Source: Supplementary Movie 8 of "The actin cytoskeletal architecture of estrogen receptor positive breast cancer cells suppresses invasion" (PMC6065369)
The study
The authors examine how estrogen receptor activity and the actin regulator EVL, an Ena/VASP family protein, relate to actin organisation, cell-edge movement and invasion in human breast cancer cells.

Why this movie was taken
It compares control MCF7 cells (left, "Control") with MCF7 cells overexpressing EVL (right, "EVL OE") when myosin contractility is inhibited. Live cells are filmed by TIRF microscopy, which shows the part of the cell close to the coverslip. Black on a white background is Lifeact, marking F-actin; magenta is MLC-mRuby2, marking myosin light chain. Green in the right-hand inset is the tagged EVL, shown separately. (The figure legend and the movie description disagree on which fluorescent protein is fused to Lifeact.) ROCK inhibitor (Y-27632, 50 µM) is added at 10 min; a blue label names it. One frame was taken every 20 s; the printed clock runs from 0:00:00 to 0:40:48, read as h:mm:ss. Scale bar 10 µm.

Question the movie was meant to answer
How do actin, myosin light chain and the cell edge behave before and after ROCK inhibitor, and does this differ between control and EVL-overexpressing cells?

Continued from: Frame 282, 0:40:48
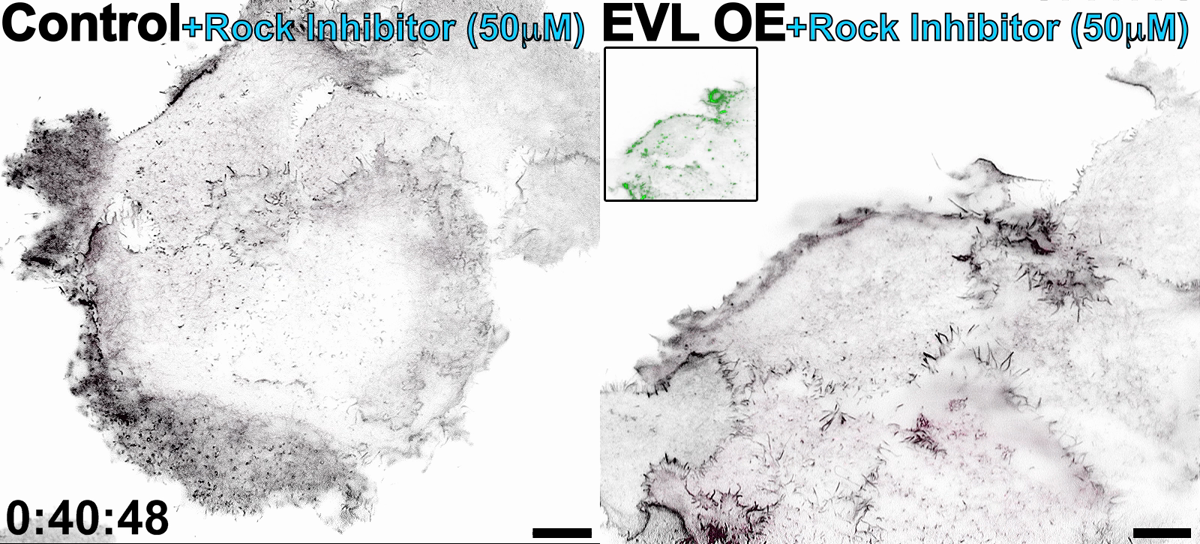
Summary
These MCF7 cells position their edges by balancing actin assembly against myosin contraction sustained by ROCK. Before inhibition, marginal light chain forms patchy bundles in the control island and a nearly continuous cable along the EVL-overexpressing cell's arched, EVL-lined edge. Both edges hold nearly still while actin turns over.

After Y-27632 at 10 min, the control's marginal bundles fall below a fifth of their light chain by 0:12:53. The cable fades more gradually, to about half by 0:11:31, a quarter by 0:14:32 and a tenth by 0:17:28, probably as myosin filaments disassemble. The control then protrudes: thin lobes start by 0:14:32, ruffles outside the former contractile patch follow by 0:17:28, and the lower margin advances from then on. Its sheet extends roughly 10 µm by 0:30:08 and still gains about 2 µm between 0:35:08 and 0:40:08. Branched actin assembly probably drives this.

The EVL-overexpressing cell keeps its arched actin line to 0:40:48. Ruffles beyond it leave a fringe of about 2-3 µm on the lower flank, but the basal apex barely advances.

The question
The movie answers this partly. It clearly shows that both groups have marginal myosin bundles and nearly stationary edges before inhibition (0:00:00 to 0:05:01), and lose most of that myosin afterwards (0:12:53 to 0:17:28). The control turns ruffles into lasting protrusions (0:20:48, 0:35:08), whereas the EVL-overexpressing arch stays in place with a limited fringe (0:40:48). In this pair, the responses therefore differ. The study's companion movie at 75 µM shows the same edge contrast, a widely spreading control and an EVL-overexpressing outer edge that gains about 1 µm, but there the EVL cell loses light chain first. The edge difference thus recurs, whereas the cable's slower myosin loss does not.

The movie does not establish that EVL causes the difference: it has one field per condition, different starting geometry and neighbours, no vehicle control and no force measurement. The control's defocus from 0:10:50, and the gap in its images from 0:11:31 to 0:12:53, obscure its earliest drug response. The first EVL image after the drug already shows light-chain loss.

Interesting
Light chain persists in patches in the EVL-overexpressing cell's neighbour, which also contain EVL, regathering with actin at 0:33:29 and 0:37:30. Another kinase, such as MLCK or MRCK, could sustain contraction there; in MDA-MB-231 cells an MRCK inhibitor removed phosphorylated light chain from peripheral bundles as well as stress fibres, whereas Y-27632 mainly affected stress fibres (PMC4195943). I am confident of the persistence, less so of the cause; add those inhibitors and stain for phosphorylated light chain.

Short curved actin bundles form rosettes in both groups (control 0:30:08; EVL junction 0:35:08), with little light chain near the control's. Crosslinking or local nucleation may organise them. The pattern is clear, the mechanism speculative; combine formin, Arp2/3 or fascin inhibition with blebbistatin.

The control's interior pales as its lower sheet gains actin (0:20:48 to 0:35:08). Actin could be redistributed outward, or the basal surface could lift from the coverslip. Confidence is moderate in the change and low in its cause; image a membrane marker in TIRF with interference reflection, and track photoactivated actin.

